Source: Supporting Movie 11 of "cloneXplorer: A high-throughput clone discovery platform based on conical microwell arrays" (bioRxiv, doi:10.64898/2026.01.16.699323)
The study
The authors build an instrument that images cells in conical microwells over days and picks chosen clones. Here mouse T cells are co-cultured with antigen-presenting cells (APCs).

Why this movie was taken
It tests the cytokine assay with OT-1 T cells, whose receptor is specific for the ovalbumin peptide SIINFEKL, and B6/WT T cells. Capture antibody coats the microwell walls and fluorescent IFN-γ detection antibody stays in the medium. This is a computed plate map, not a direct cell image: each square is one well (rows A-H, columns 1-12) and maps its microwells; brighter grey means more IFN-γ signal (bar at right, no numbers). Columns 1-6 are OT-1, 7-12 B6/WT. In each set, the order is: untreated (apparently no APC), MC38 colon cancer cells without peptide, MC38 with peptide, MC38-ova (expressing ovalbumin) without added peptide, and dendritic cells (BMDC, printed "BDMC") without, then with, peptide. Rows A-D are labelled stim+3, E-H stim+1 (meaning not stated). Stated interval 4 h; printed clock 2 to 50 h. No scale bar.

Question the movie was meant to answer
How does the IFN-γ signal in each well change over time, and does it differ with T cell source, APC and peptide?

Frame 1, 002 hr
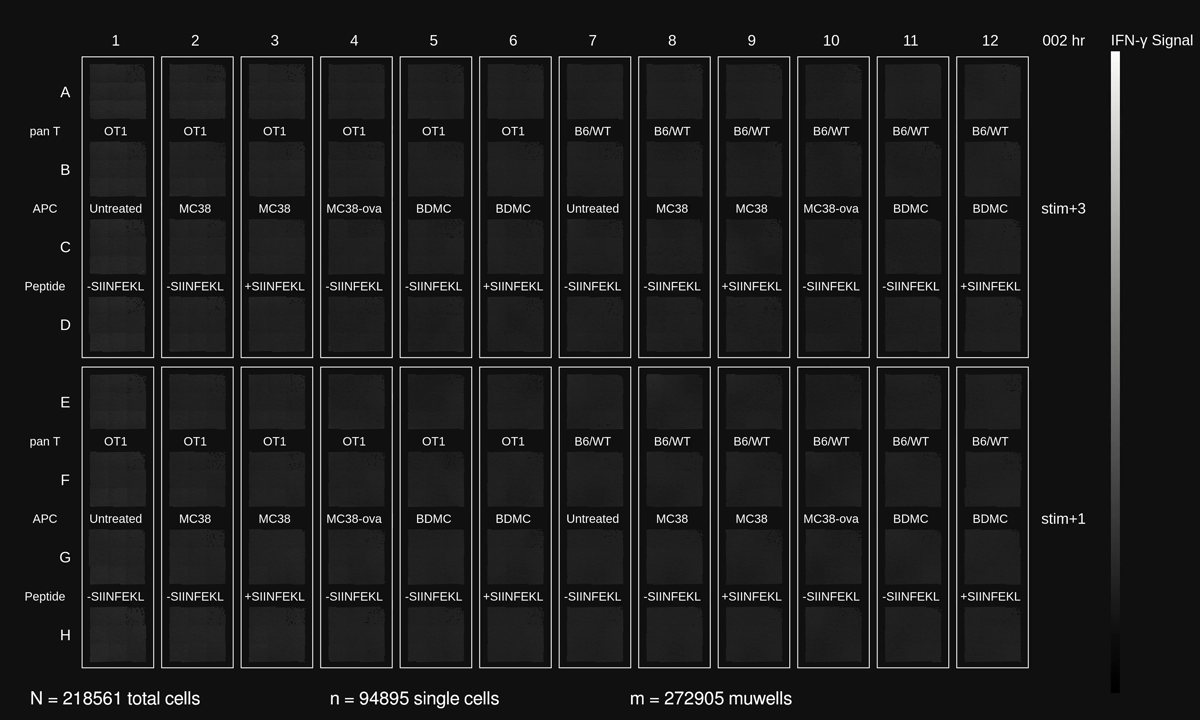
OT-1 T cells carry a receptor for SIINFEKL, an ovalbumin peptide held on the MHC class I molecule H-2Kb. MC38 cells and B6 dendritic cells both normally express H-2Kb, so either can present peptide added from outside, while MC38-ova must cut it from its own ovalbumin. In other work, receptor engagement drives IFN-γ transcription and secretion within hours, sooner in experienced than in naive T cells, and dendritic cells add CD28 costimulation that tumour cells mostly lack. B6/WT T cells have mixed receptors, very few of which fit SIINFEKL, so they test whether a response needs that specificity. Here secreted IFN-γ should be caught on the microwell wall and bind detection antibody, so signal reports accumulated cytokine near its source rather than momentary secretion.

At 2 h no condition shows a response: OT-1 wells with peptide-loaded APCs are as dim as untreated and B6/WT wells, in both stim groups. The faint, even grey is probably unbound detection antibody and background. T cells may still be finding APCs, or beginning to signal and transcribe, but this map cannot show that; any early secretion remains below visible detection. This shared baseline means that later differences should reflect what the cells release.

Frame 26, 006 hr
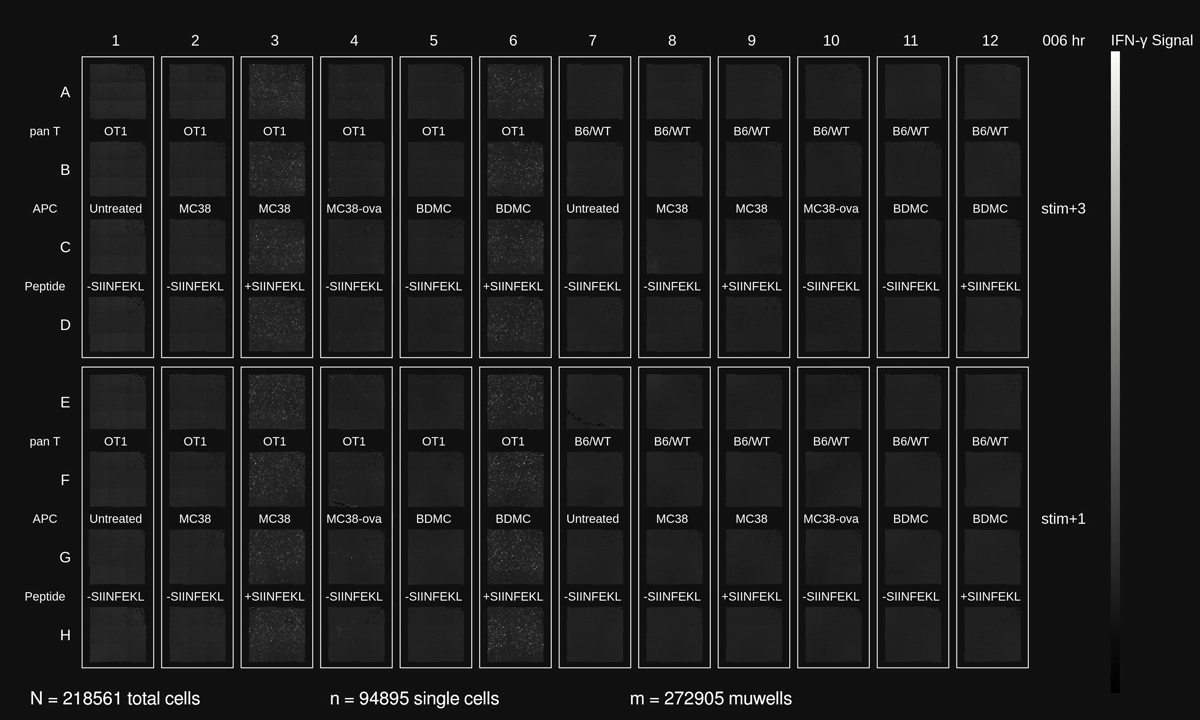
OT-1 T cells have begun releasing IFN-γ where SIINFEKL was supplied: between 2 and 6 h, scattered microwells brighten with peptide-loaded MC38 and dendritic cells, in every replicate of both stim groups. The same APCs without peptide stay at baseline, as do B6/WT T cells even with peptide, so the response needs both antigen and the matching receptor. A delay of a few hours fits receptor signalling, transcription and secretion. The two APC types look similar, so strong dendritic-cell costimulation does not seem limiting for this first release.

MC38-ova wells show only a few faint specks with OT-1 cells, probably because tumour cells processing their own ovalbumin display fewer peptide–H-2Kb complexes than added peptide creates. The speckling shows that responses are uneven: some microwells may lack a T cell–APC pair, or their T cells may respond later. Carried-over peptide presented by T cells themselves cannot be excluded.

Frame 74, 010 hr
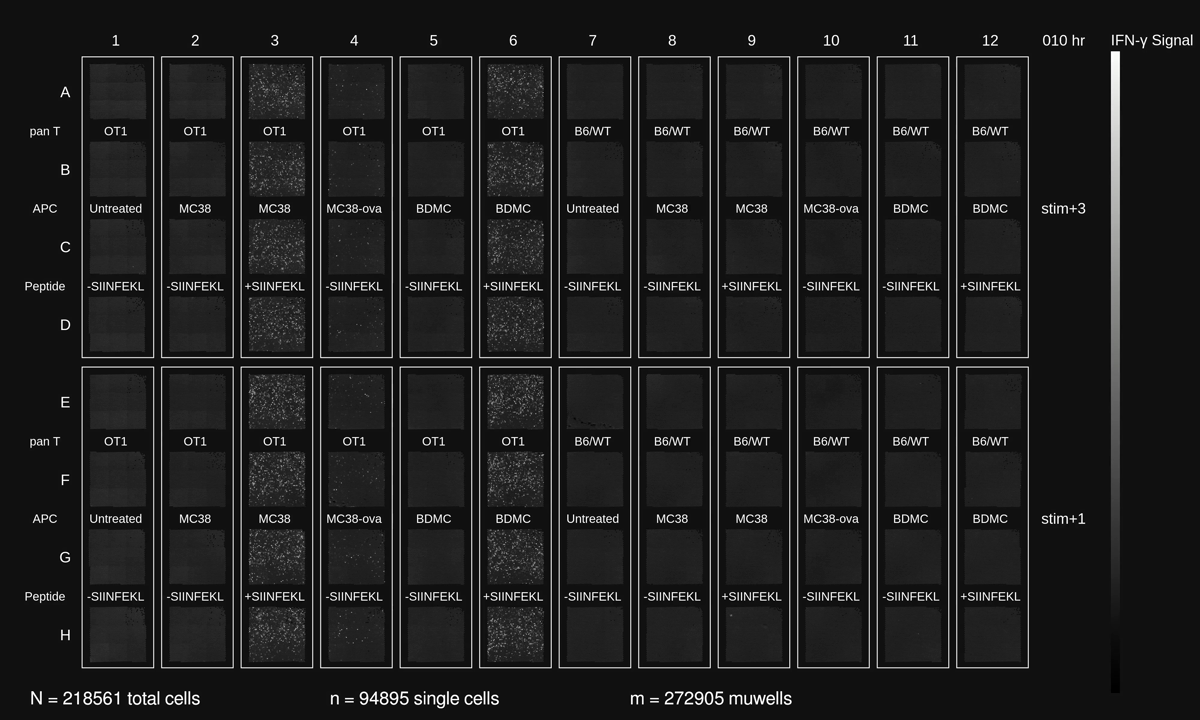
OT-1 T cells are now in sustained IFN-γ release: between 6 and 10 h, microwells with peptide-loaded MC38 or dendritic cells become much brighter, and more of them are visibly positive. The gain exceeds that of the first four hours, as expected if early responders keep secreting while slower cells join, although captured cytokine accumulates even at a constant rate. Bright microwells still sit among dark ones, so capture appears to hold most cytokine near its source. The two APC types remain similar, but stim+1 wells now average about a sixth more signal than stim+3, consistently with dendritic cells and less evenly with MC38.

OT-1 cells facing MC38-ova now respond clearly but sparsely, with roughly 15 to 30 positives in every replicate. A few distinct positives rather than a general weak rise suggest that most T cells remain below threshold, perhaps because ovalbumin presentation varies between tumour cells or few microwells contain a productive pair.

Controls stay at baseline. Faint specks with B6/WT cells, one facing peptide-loaded MC38 and one facing dendritic cells without peptide, could be rare responders, stray OT-1 cells or artefacts.

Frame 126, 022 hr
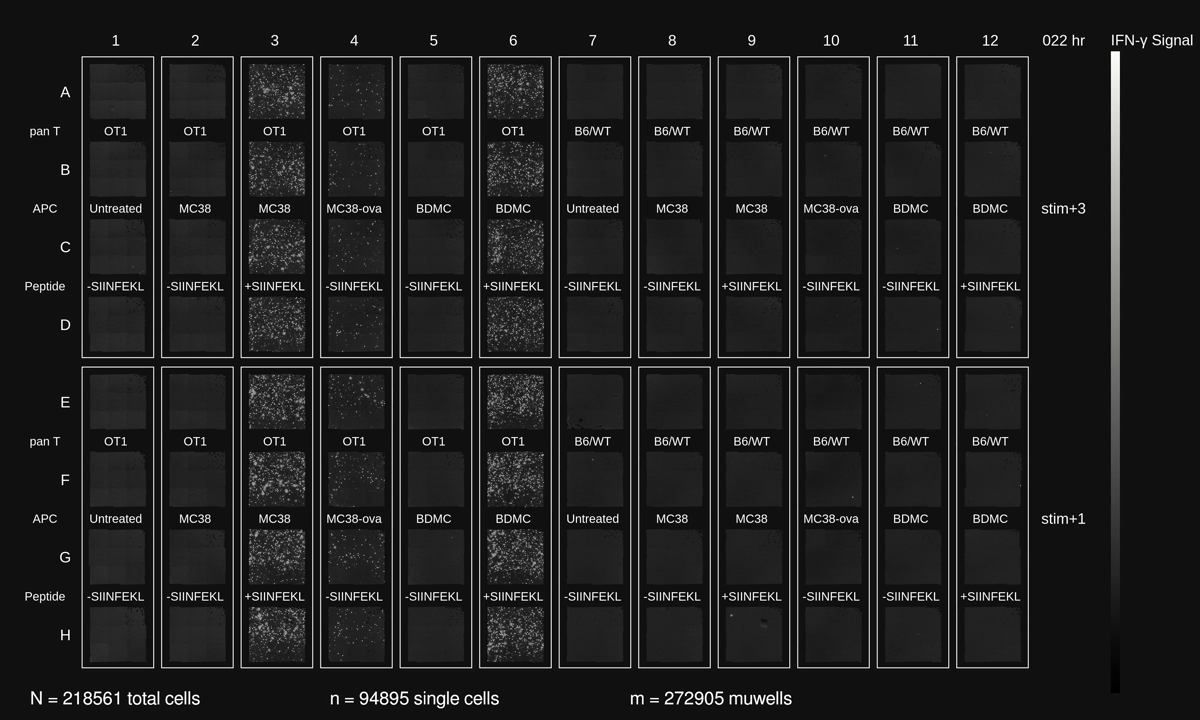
OT-1 T cells keep adding IFN-γ with peptide-loaded MC38 or dendritic cells from 10 to 22 h, mostly as a build-up in wells already responding. There is no second burst: well-wide gain falls from its 6 to 10 h pace to about a third or less by 18 to 22 h, as expected if the first wave of secretion is easing, although local capture may also be filling. Some bright spots enlarge into patches. A close-up movie from the same study shows cytokine from the strongest OT-1 secretors spreading past the microwell rim toward the neighbours, so some patches are probably spillover, though neighbours responding independently would look similar. Stim+1 wells now hold roughly a quarter more signal than stim+3, clearest with dendritic cells.

OT-1 cells facing MC38-ova show the clearest recruitment: positives roughly double, to about 40 to 70 per well, and brighten in every replicate, yet stay sparse. Many of the new ones lie away from earlier positives, so spillover cannot explain them. Slow accumulation could lift weak secretors into view, or late T cell-tumour contacts could start new responses. IFN-γ is known to raise MHC class I and peptide processing in tumour cells, so early responders might also improve ovalbumin presentation nearby; this map cannot test that.

OT-1 controls without antigen stay flat. B6/WT wells gain only isolated specks, including without peptide, so these are not evidence of SIINFEKL recognition.

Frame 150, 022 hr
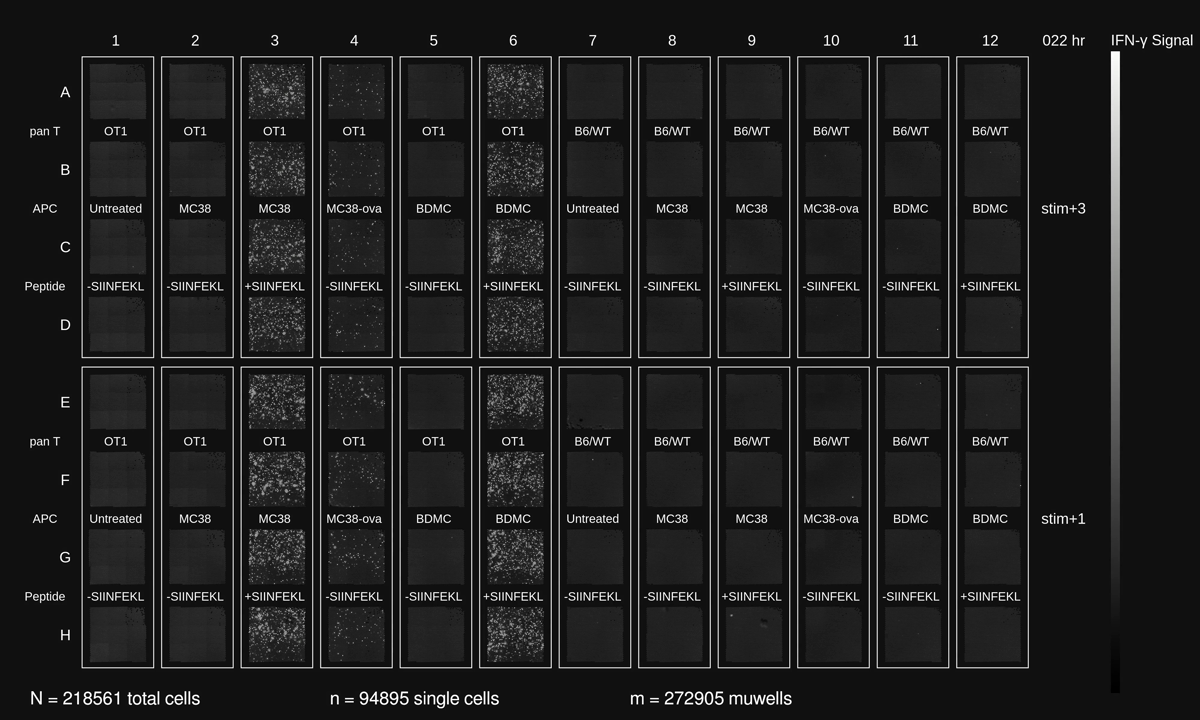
No biological time has passed: the clock still reads 22 h and the IFN-γ pattern is the same in every well, so this is the same measurement held on screen. It says nothing about whether OT-1 T cells have slowed or stopped secreting.

The held map does allow one comparison. OT-1 cells facing MC38-ova differ from those given peptide-loaded MC38 mainly in how few microwells are positive: about 56 distinct positives per well, against at least 170 with added peptide, where merging hides more. A typical MC38-ova positive is also dimmer, by roughly 40%, but in every replicate the brightest exceed the typical positive with added peptide. Limited antigen therefore probably reduces how many T cells respond more than it caps what each responder can release. That agrees with the all-or-none, threshold-like cytokine switch described for CD8 T cells in other work, where the amount released can still vary (PMC7477745). Uneven T cell-tumour pairing, later starts, or more than one secretor in a microwell could give a similar pattern.

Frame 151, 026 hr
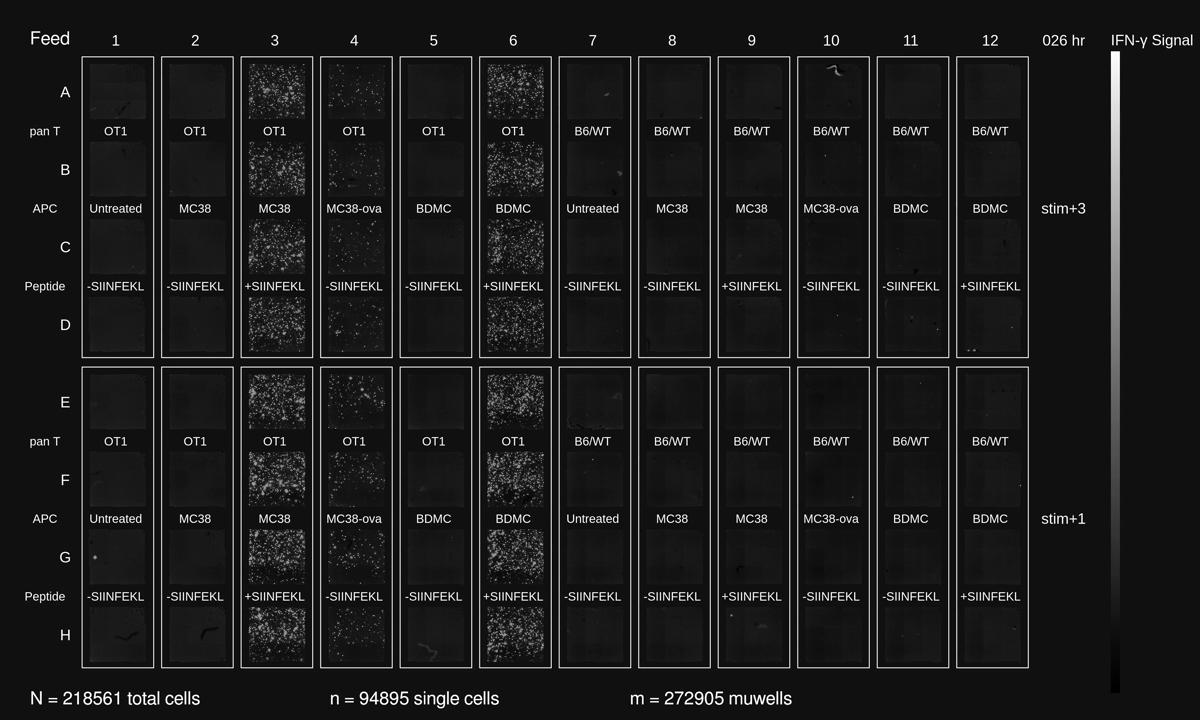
The cultures were fed around this time point ("Feed" is now printed), and the IFN-γ already captured stayed in place. OT-1 cells with peptide-loaded MC38 or dendritic cells keep essentially the same pattern of positive microwells, and those facing MC38-ova remain sparse. Even grey falls by about a third in every condition, including wells without antigen, while the brightest positives barely change, so this is not a drop in secretion. Feeding probably diluted or replaced free detection antibody, which supports the earlier reading of that grey as unbound antibody. That the positives survive suggests cytokine held on the walls rather than free in the medium.

Positives stand out more against the darker background, so the extra contrast is not evidence of faster release. A few MC38-ova positives look new or brighter, including a small cluster in one stim+3 replicate, consistent with slow continued recruitment. A lone bright spot among untreated OT-1 cells appears at full size in this one step, as do fibre-like objects in several other wells, so it may be contamination brought in with feeding rather than antigen-independent secretion.

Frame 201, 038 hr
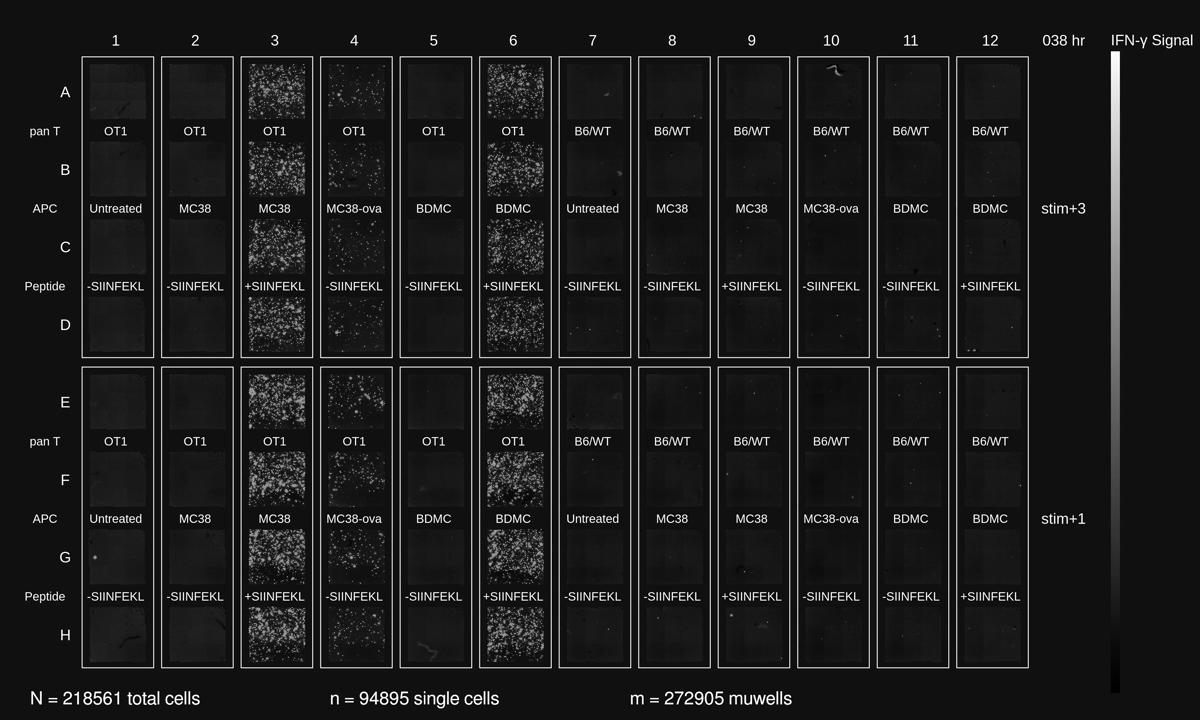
OT-1 T cells keep releasing IFN-γ after feeding. From 26 to 38 h, signal above the antigen-free wells rises by about a third with peptide-loaded dendritic cells and by about a half with peptide-loaded MC38. The gain is at least as large as over the 12 h from 10 to 22 h, so feeding neither stopped the response nor exhausted detection. Dim and intermediate microwells gain most, while the brightest hardly change, probably because their walls are near the most they can capture or the map can show. Sparse bands in several stim+1 wells remain sparse beside dense positives, so cytokine has not spread across the well; those areas probably hold fewer productive pairs. Stim+1 still looks brighter than stim+3.

OT-1 cells facing MC38-ova raise their captured signal by about half, but mostly in and around existing positives, and stay sparse, so twelve more hours have not brought most of them to visible secretion.

B6/WT wells gain scattered faint specks, even without APCs or peptide. Many emerge after the feeding step, so debris brought in at feeding does not explain them all; rare memory-like T cells releasing IFN-γ independently of SIINFEKL could. The lone spot among untreated OT-1 cells has not grown or brightened since it appeared, which fits debris better than accumulating secretion.

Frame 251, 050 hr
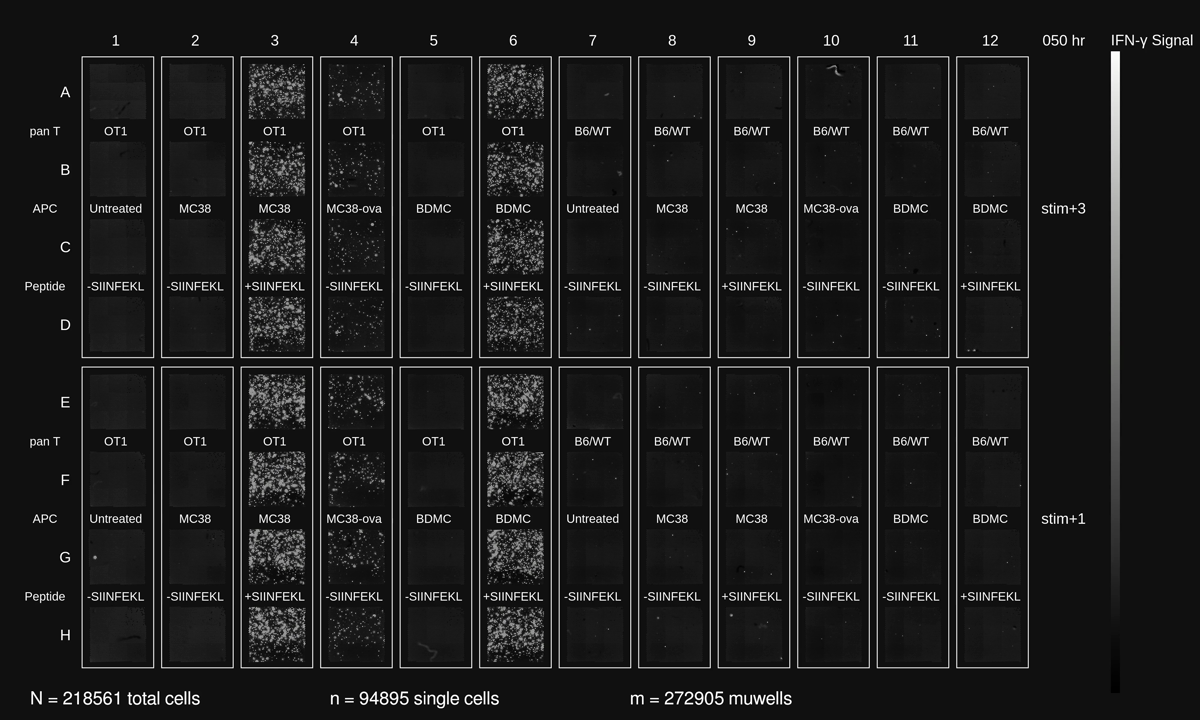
OT-1 T cells are still adding IFN-γ at 50 h: from 38 to 50 h, signal above the antigen-free wells rises by another quarter to two fifths with peptide-loaded MC38 or dendritic cells, close to the pace of the previous 12 h overall. The brightest microwells no longer gain, whereas dimmer ones brighten and patches widen and merge. The ceiling therefore looks local, probably filled capture sites or the limit of the map, while weaker or later secretors and spillover from strong ones keep raising the total.

OT-1 cells facing MC38-ova slow more clearly, with only a few new positives per well and a smaller gain than in the previous 12 h, although unused capture area is plentiful there. In the study's close-up of this pairing, individual secretors level off at very different brightness while a few new ones start late. Many T cells therefore probably stop before their microwell is full, perhaps as receptors are internalised, peptide-H-2Kb complexes decay or targets are killed.

B6/WT wells stay near baseline with about three faint specks each, even in untreated wells, so SIINFEKL recognition is not needed to explain them. OT-1 cells without antigen remain flat. Over 50 h, the response therefore depended on matching receptor and antigen, and antigen supply mattered far more than APC type. Stim+1 ends about a quarter brighter than stim+3 with peptide.

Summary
OT-1 T cells release IFN-γ when their receptor binds SIINFEKL on H-2Kb, and microwell walls capture the cytokine, so the signal is largely cumulative. At 2 h no condition responded. By 6 h, OT-1 cells with peptide-loaded MC38 or dendritic cells had scattered positive microwells, a delay that fits signalling, transcription and secretion. Signal rose fastest from 6 to 10 h, then more slowly to 22 h. OT-1 cells facing MC38-ova showed faint specks at 6 h, clear but sparse positives at 10 h and about twice as many by 22 h, probably because endogenous ovalbumin yields fewer peptide-H-2Kb complexes. Feeding, marked at 26 h, lowered the background everywhere but left positives in place, as expected for wall-bound cytokine. With added peptide, signal then kept rising to 50 h, at least as fast overall as from 10 to 22 h; only the brightest microwells levelled off, probably at a local capture or display limit. The MC38-ova response slowed after 38 h. OT-1 cells without antigen stayed near baseline, as did B6/WT cells apart from isolated specks.

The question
The movie answers this clearly for the pattern and only partly for rates. IFN-γ signal rises early and strongly in OT-1 wells with added peptide (2, 6 and 10 h) and continues to rise through 50 h without a well-wide plateau. It rises later and sparsely with MC38-ova (10, 22 and 50 h). MC38 and dendritic cells look similar once loaded, and neither triggers OT-1 cells without peptide. B6/WT wells remain near baseline under every condition, so the strong response needs both matching receptor and antigen. Signal per cell, true secretion rate and responder fraction cannot be read from this map. It has no numerical scale, does not show which microwells hold T cell-APC pairs, and late patches probably include cytokine that spilled from neighbours.

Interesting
1. MC38-ova gives about a third as many distinct positives as added peptide at 22 h, or fewer, yet the brightest in every replicate exceed the typical peptide positive. Limited antigen may reduce how many OT-1 cells respond more than each one's output. Confident of the pattern, less of the cause. Test: titrate peptide, stain SIINFEKL-H-2Kb on MC38-ova, and score only microwells with one T cell and one tumour cell.

2. B6/WT wells reach about three faint specks each by 50 h, even untreated, against about one in antigen-free OT-1 wells. Many emerge gradually after the feeding step, which debris delivered by feeding would not do. Memory-like T cells in the mixed repertoire could release cytokine without SIINFEKL. Low to moderate confidence, since some specks are probably debris. Test: check for live cells at specks, use T-cell-free wells, and compare sorted CD44-low and CD44-high cells.

3. Stim+1 wells pull ahead of stim+3 by 10 h and end about a quarter brighter with added peptide, and further ahead with MC38-ova. If the label refers to time since prior stimulation, activation history may alter secretion. Confident of the difference, low confidence in the cause: plate position and cell density are confounded. Test: randomise rows, match densities and quantify signal per T cell.

